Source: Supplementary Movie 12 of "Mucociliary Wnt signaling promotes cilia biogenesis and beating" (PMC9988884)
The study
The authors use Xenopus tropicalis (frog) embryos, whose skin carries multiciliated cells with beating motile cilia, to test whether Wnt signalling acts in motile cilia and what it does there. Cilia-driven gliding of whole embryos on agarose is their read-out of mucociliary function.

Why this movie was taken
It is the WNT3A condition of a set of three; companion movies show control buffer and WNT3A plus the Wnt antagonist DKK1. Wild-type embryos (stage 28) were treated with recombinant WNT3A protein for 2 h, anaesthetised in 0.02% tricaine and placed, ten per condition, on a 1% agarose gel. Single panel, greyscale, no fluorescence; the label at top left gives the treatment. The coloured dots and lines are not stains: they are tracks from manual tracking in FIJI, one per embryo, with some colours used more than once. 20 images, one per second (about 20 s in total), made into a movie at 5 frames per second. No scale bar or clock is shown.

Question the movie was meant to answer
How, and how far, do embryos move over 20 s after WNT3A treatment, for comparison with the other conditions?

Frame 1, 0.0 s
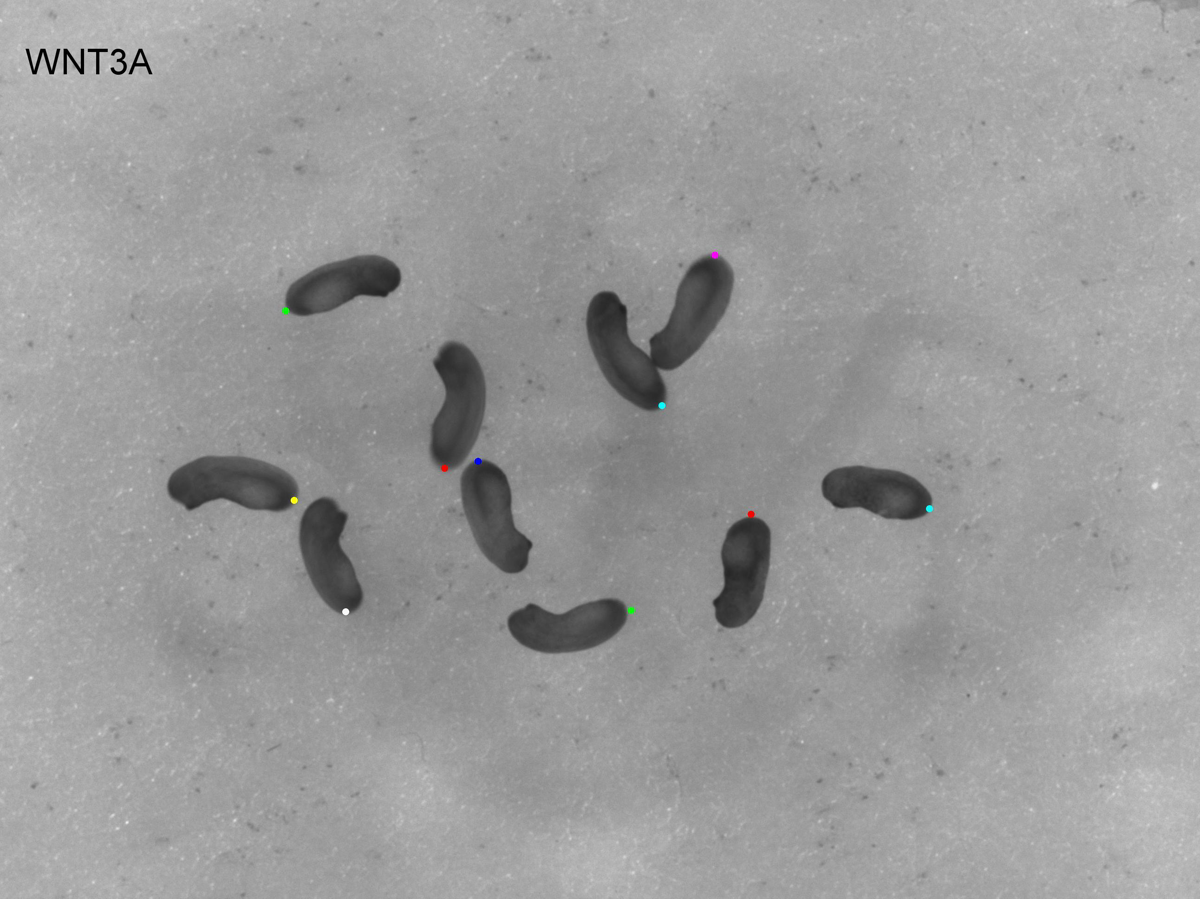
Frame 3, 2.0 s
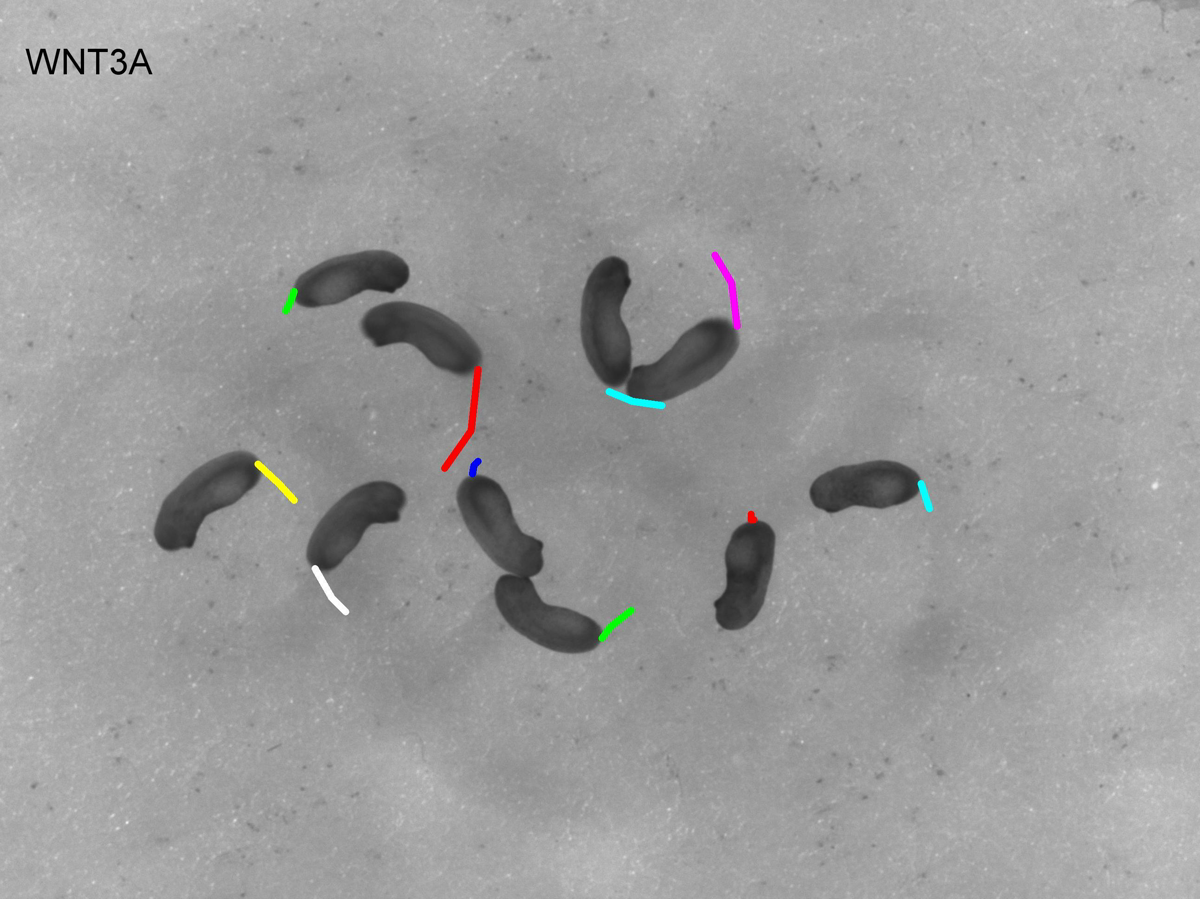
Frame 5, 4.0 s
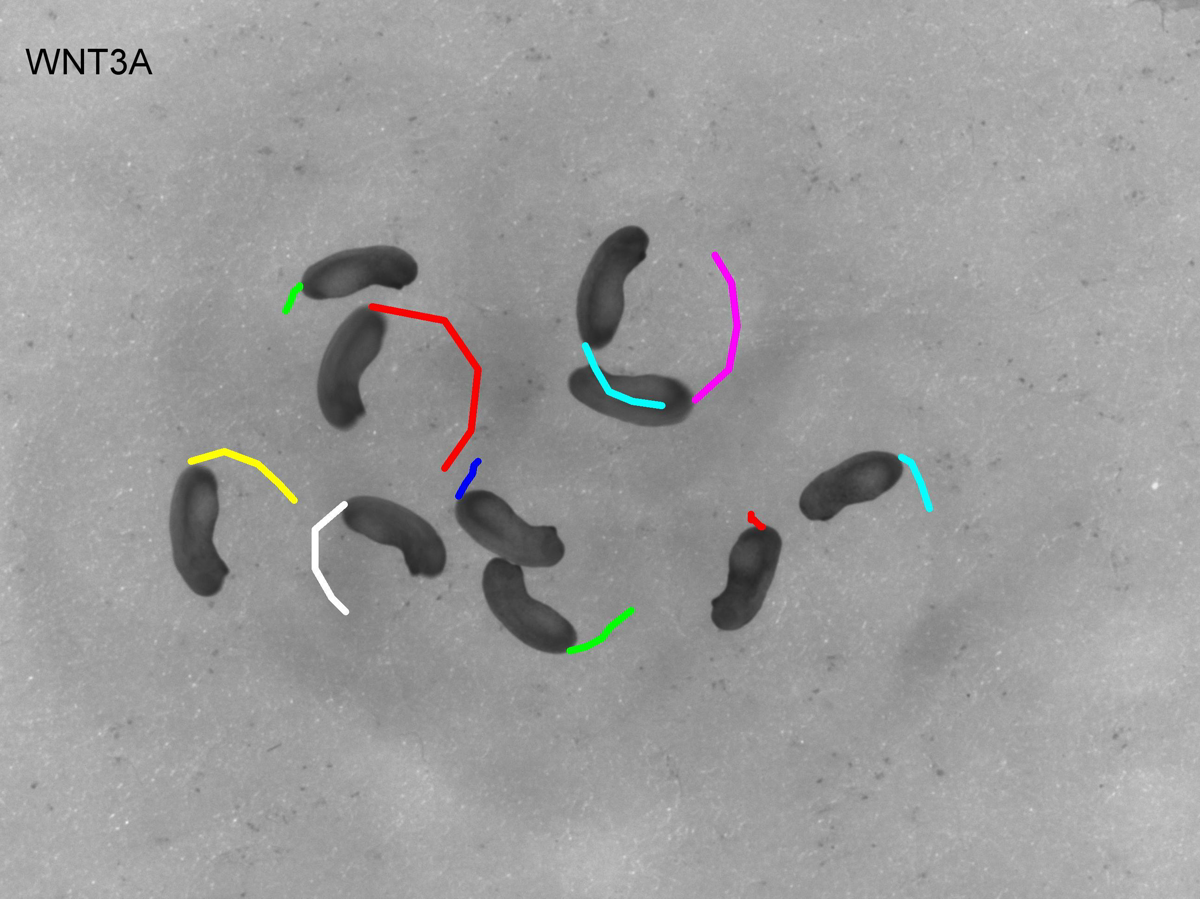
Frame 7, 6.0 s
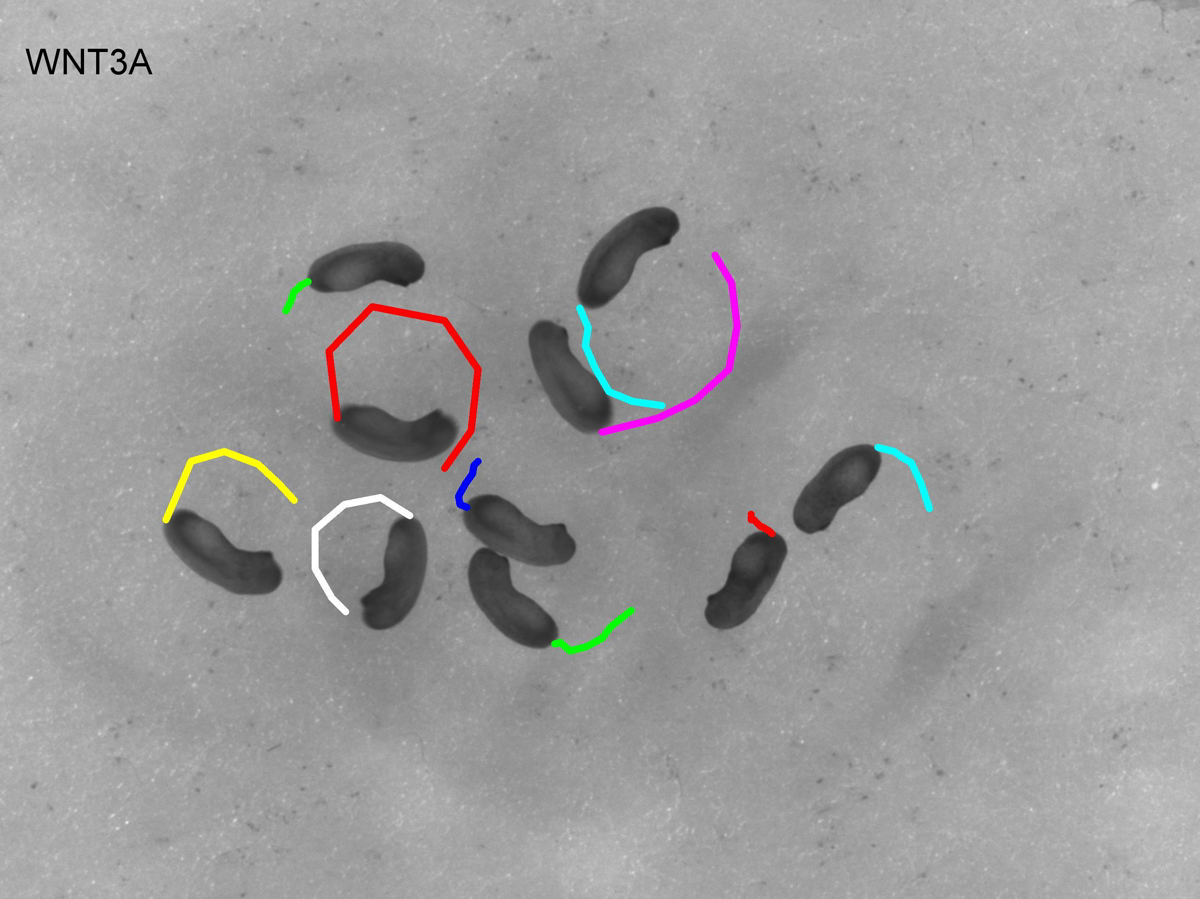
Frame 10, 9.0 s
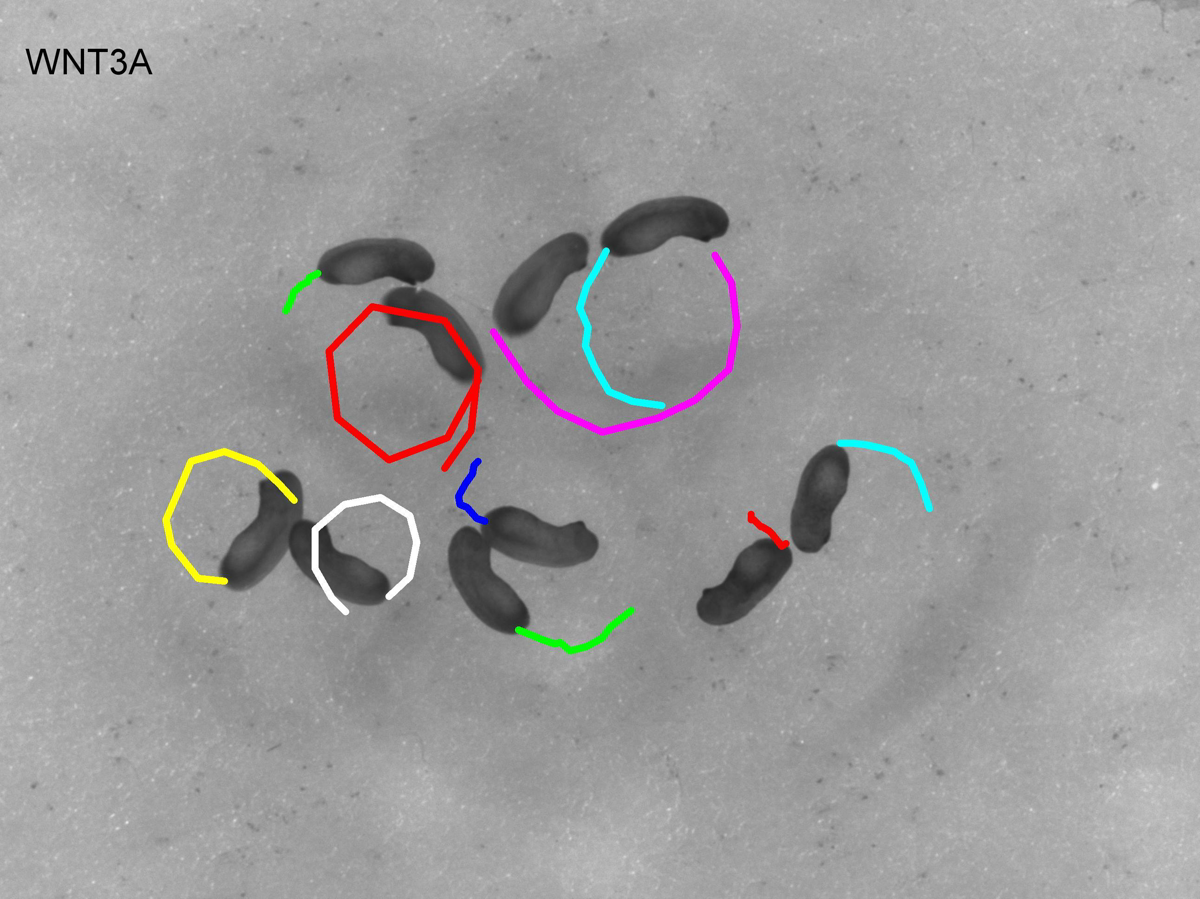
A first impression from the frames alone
Turning direction follows the flank an embryo lies on, always toward the belly. All ten turn toward their concave ventral side. Six turn clockwise and four counterclockwise, so no common current or dish rotation explains it. Gliders that complete laps retrace similar loops. Fixed curvature could steer them, but bend does not predict loop tightness well: the strongly bent upper leader turns gently. A dorsoventral difference in cilia, mucus or friction may contribute. Multiciliated cells are known to be planar polarised and to drive tailward flow; whether this steers embryos is inference.

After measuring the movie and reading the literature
Cilia-driven frog embryos nearly always circle belly-ward
Of 30 anaesthetised stage-28 frog embryos pushed along by their skin cilia, 26 curved toward their own belly whichever side they lay on, one turned slightly the other way and three hardly turned, but what steers them is not established.

What cannot be concluded comes first. No embryo was flipped, straightened or flow-mapped, so the cause of turning is untested. The one shape test available in older embryos came out null: St. 32 bend against turn, Spearman 0.04, n=21, with imperfect masks.

The turning itself is real. Embryos lie on one flank and are driven head-first by skin cilia. With belly side fixed by the cement gland, all 10 of 10 WNT3A embryos rotate belly-ward, 31 to 895 degrees in 19 s. Six go clockwise and four counterclockwise together, so no shared current or dish rotation explains it. Over three St. 28 movies 26 of 30 turn more than 10 degrees belly-ward, one turns 13 degrees back-ward (a kinked, nearly immobile embryo) and three barely turn. Collisions do not produce it: away from neighbours, one-second turns of at least 4 degrees number 124 belly-ward and none back-ward; the five back-ward steps are all near a neighbour.

It is not specific to WNT3A. Control and DKK1 embryos share the sign, and net turn mostly follows distance travelled (Spearman 0.89).

It is not a law. Among St. 32 embryos scored consistently, 10 turned belly-ward, 5 back-ward and 6 barely; nine were unscored. 'Always' therefore holds for this movie only, and the bias is claimed for St. 28.

What might steer them? In normal St. 28 embryos belly and concave side coincide. Pooled, more bent embryos turn more per length (0.58, n=17, p=0.015), contrary to the reader's wording, but not within WNT3A (0.30) or the other two movies (0.48). Two St. 32 embryos with equal measured back-bend turned in opposite senses. I put body shape at about 45% and a back-belly difference in thrust or drag at about 40%; both may act.

The paper draws this without naming it. Figures 1b, 2b, 2f, 4d and Supplementary Figs 1b, 1j, 6h and 6i show circling or realigned belly-side trails, with occasional dorsal ones; the passages and legend read discuss distance only. The nearest other paper opened, PMC6168554, notes that gliding depends on which side a tadpole lies on and flips tadpoles to show it, but does not describe turning. That flip is the decisive test here.

A practical point: the assay tracks the tail tip, so an embryo pivoting 58 degrees while its centre moves 0.17 length still scores as gliding.

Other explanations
1. Back-belly difference in thrust or drag (cilia density or angle, belly friction, mucus): about 40% as main cause, compatible with the first. For: bend explains little within any one movie; slow pivoting also goes belly-ward (WNT3A red2 turns 58 degrees while its centre moves 0.17 length). Against: 5 of 15 turning, scored St. 32 embryos go back-ward; most are morpholino plus drug, so cilia may be altered. Untested.
2. Current, dish tilt or rotation: excluded, 6 clockwise and 4 counterclockwise at once.
3. Collisions: excluded as the general cause, 124 to 0 free turns. They do alter paths: all 5 back-ward St. 28 steps occur near a neighbour.
4. Muscle contraction: unlikely; a rigid frame-1 template still fits after 19 s.
5. WNT3A changes steering: not supported; sign is the same in control and DKK1. Larger net turn follows longer path (Spearman 0.89), and WNT3A embryos here are also more bent (median 41 against 25 and 21), a confound.
6. Tracking-dot artefact: excluded, rotation comes from body outlines.

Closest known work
PMC9988884 (source paper, opened): same assay; belly-side loops visible in realigned figures, not commented on in the passages read.
PMC6168554 (opened by keyword): nearest other paper. Stage-33 Xenopus tadpoles glide over agar by skin cilia; with one side injected, gliding was pronounced on the uninjected side and absent when flipped to the injected side. Same: the flank an embryo lies on matters, and flipping is feasible. Different: it reports whether they glide, not which way they turn (in the passages read).
PMC12019409 (opened by keyword): cilia orientation in Xenopus; nothing on gliding direction.
PMC8531007, PMC8187229 (not opened, abstracts only): asymmetric ciliary drive gives helical paths in ciliates and model swimmers.
Left as new: the count and sign of the belly-ward bias at St. 28, and its weakening at St. 32. Seven searches found no such report; they cover titles and abstracts only.

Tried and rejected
First masks leaked into background shadow (a check gave no output); bend and contact values from a check were dropped and contact was redone with good masks. Tail-dot tracking failed on retraced loops, used only for Co red2. My first draft called lrp6 blue 'nearly straight'; the later mask measures it slightly back-bent (-23), so that claim is withdrawn. It also treated the ccny/l1 179-degree back-ward turn as support for shape steering; its contact and failed mask remove that. St. 32 bend as a test of shape steering came out null. Nine St. 32 embryos are unscored: eight tracked discordantly, one (ccny/l1 magenta) left out for an ambiguous head. Common current, collisions and WNT3A-specific steering were tested and rejected.

